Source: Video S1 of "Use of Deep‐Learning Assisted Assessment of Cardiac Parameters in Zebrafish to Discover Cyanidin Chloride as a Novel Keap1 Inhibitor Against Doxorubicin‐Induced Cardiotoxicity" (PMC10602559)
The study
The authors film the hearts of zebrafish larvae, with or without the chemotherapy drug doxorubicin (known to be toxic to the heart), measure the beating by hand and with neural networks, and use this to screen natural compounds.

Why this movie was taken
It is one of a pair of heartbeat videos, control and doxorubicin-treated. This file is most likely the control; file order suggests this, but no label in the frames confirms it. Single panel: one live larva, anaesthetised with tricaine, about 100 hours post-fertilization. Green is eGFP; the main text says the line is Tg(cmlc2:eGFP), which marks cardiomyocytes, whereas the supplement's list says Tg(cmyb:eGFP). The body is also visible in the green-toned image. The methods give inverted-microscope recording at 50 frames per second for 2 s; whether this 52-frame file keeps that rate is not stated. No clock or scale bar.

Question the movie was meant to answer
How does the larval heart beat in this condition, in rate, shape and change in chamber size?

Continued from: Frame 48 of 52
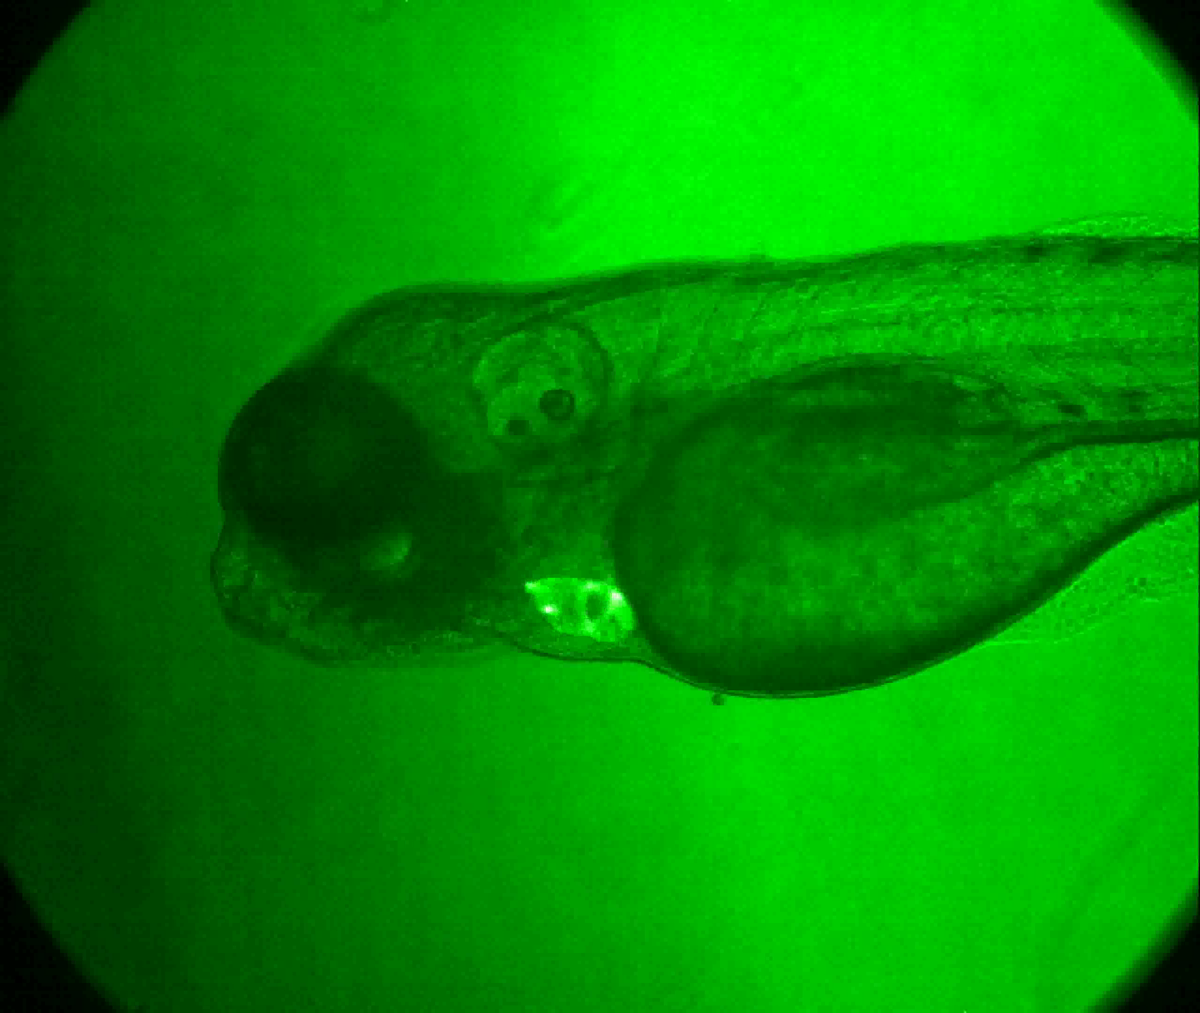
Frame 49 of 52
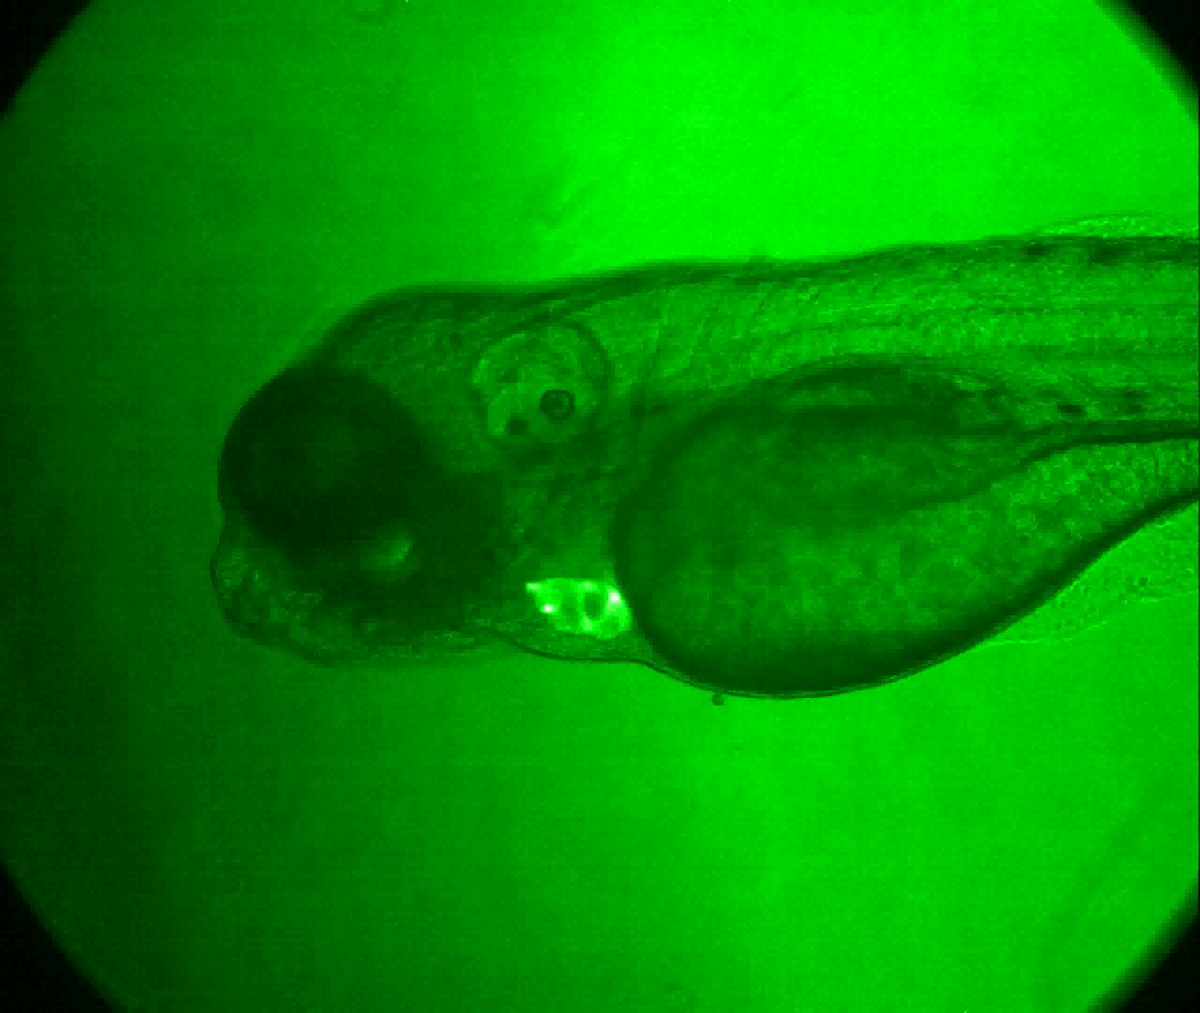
The ventricle has probably finished most of its stroke and is held small, while the yolk-side part, probably atrium, is now retracting clearly. The ventricular tip, flat upper wall and dim lumen hardly change in this step, but the yolk-facing wall draws headward and the lower wall rises further off the pericardial floor. Movement confined mainly to the yolk side argues against the whole heart drifting.

The yolk-side area had already begun to fall during the ventricular stroke, so this is the later part of a retraction that lags the ventricle rather than a clean new start. Atrial cardiomyocytes may be shortening after a fresh pacemaker discharge, before excitation crosses the atrioventricular canal. Recoil of a junction pulled yolkward by the ventricle could produce the same movement, and the rounded lumen does shift slightly headward while staying open.

The same retraction against a still ventricle occurred at frame 4, five cycles earlier at nine frames each. That recurrence makes the slow shift at the start part of the beat and extends the steady rhythm across nearly the whole file.

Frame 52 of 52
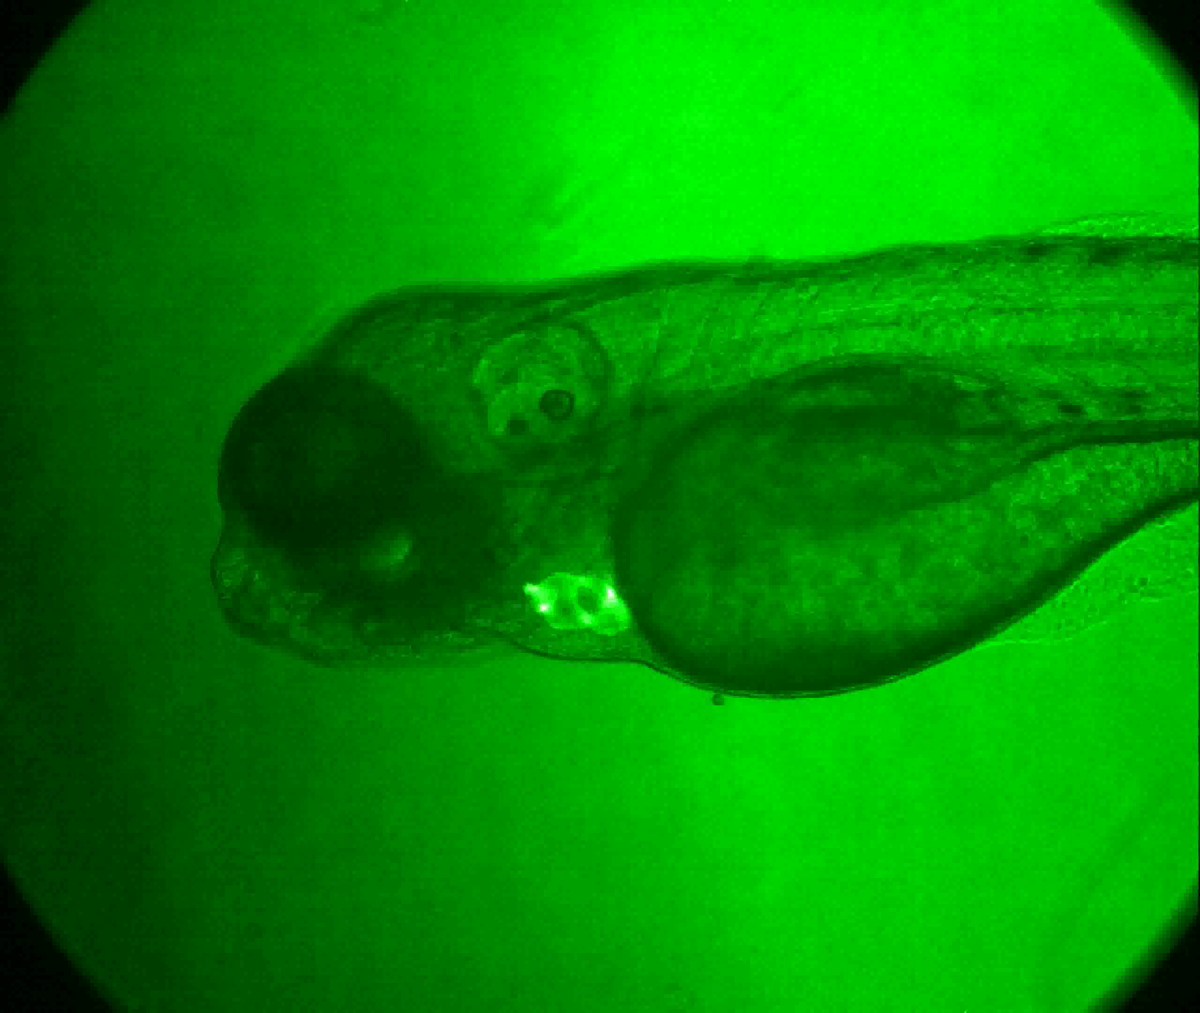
The heart has begun its sixth recorded ventricular filling, following the retraction of the yolk-side part, probably atrium, seen at frame 49. In frame 50 the ventricle is still compact as the lower yolk-side wall keeps rising. The ventricle starts to round in frame 51, and in the last step its flat upper wall domes outward as a groove deepens below the presumed atrioventricular junction. Its cardiomyocytes have probably cleared calcium, letting the wall recoil and yield to atrial blood. The rounded lumen tilts and moves headward without emptying, so twisting still prevents a reliable atrial volume.

Early filling near frames 7, 16, 25, 34, 43 and 52 gives five cycles of about nine frames, consistent with steady pacemaking and no dropped ventricular beat; atrial beats are not resolved separately. The ventricle alternates between a compact wedge and a rounded chamber, and the fullest and smallest outlines repeat to within about 3%, so there is no visible weakening. Roughly 170 beats per minute holds only if the file spans 2 s, and nothing in these frames alone confirms that the larva is untreated.

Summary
The larva's heart is a two-chambered pump whose walls are outlined by eGFP, as expected of the cardiomyocyte reporter. Pacemaker cells at the venous inflow normally excite the atrium. After a delay at the atrioventricular canal, the ventricle follows and ejects blood headward.

The recording opens late in a ventricular stroke: the head-side part, probably ventricle, finishes contracting while the yolk-side part, by position probably atrium, retracts (frames 1–5). The ventricle starts to round near frame 7, then both parts enlarge together by about 30% in two frames (7–9). As the ventricle shortens into a wedge (9–13), the yolk-side part first stays broad, then shrinks too. Early filling recurs near frames 7, 16, 25, 34, 43 and 52, giving five cycles of nine frames. The yolk-side part follows the ventricle by only about one frame. Atrium and ventricle normally contract alternately in zebrafish larvae (PMC8771564), so the yolk-side outline is not a simple readout of atrial volume; overlapping ventricular muscle or twisting may dominate it. The rhythm fits steady pacemaking, but electrical activity, blood flow and a separate atrial beat are not shown. A beat would last about 350 ms if the file spans 2 s, or an implausible 180 ms at 50 frames per second.

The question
The movie answers partly. Rhythm is clear: five regular cycles, with no dropped ventricular beat. The rate is about 170 per minute only if the 52 frames span 2 s. The first three frame steps each cover only about half the usual part of a beat, so frame spacing may be uneven there; the later beats set the period. Shape is also clear: the ventricle alternates between a rounded, thin-rimmed chamber (frames 9, 18, 27–28, 36–37, 45–46) and a compact wedge with a dim, narrow lumen (13, 22, 31, 40, 49). In projection the whole heart outline shrinks by about a quarter each beat and the head-side part by about 30%, and the fullest and smallest outlines repeat to within about 3%, so there is no visible weakening. These are outline areas, not chamber volumes, and there is no scale bar.

No marked pericardial swelling is seen. The frames alone cannot confirm the treatment, but the companion heartbeat movie shows a hugely swollen pericardium, a narrow wedge-shaped ventricle trailing a thin strand toward the yolk, and a cycle of about 11.4 frames. Since the supplement lists one control and one doxorubicin-treated heartbeat movie, this larva is very probably the control and serves as the healthy baseline. If both files share the same frame spacing, the companion heart takes about a quarter longer per beat.

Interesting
1. The rounded yolk-side lumen never collapses. It opens abruptly one frame before the heart is fullest, and narrows as a second dark space opens below it (frames 35–37, 44–46). It may be a section through the atrioventricular canal, or be exposed by cardiac twisting. The repetition is certain, the identity is not. Light-sheet imaging with myocardial and endocardial reporters would distinguish these.

2. Filling is abrupt, about two frames against about five for contraction, and both parts enlarge together (frames 7–9, 25–27). Atrial contraction is considered the main drive for ventricular filling in zebrafish (PMC8771564), yet here elastic recoil may assist it. Confidence is moderate, because rotation could exaggerate the expansion. Faster imaging of red-cell flow and wall motion, before and after blocking atrial contraction, would test it.

3. Especially strong eGFP persists near the ventricular tip, at its lower head-side edge and beside the yolk, through both filling and contraction. These may be thicker or folded myocardium, or walls seen edge-on. The persistence is clear, but the signal is saturated there, so reporter level cannot be compared and the cause is uncertain. Unsaturated optical sectioning with a membrane label and a second cardiomyocyte marker would separate tissue thickness from reporter level.

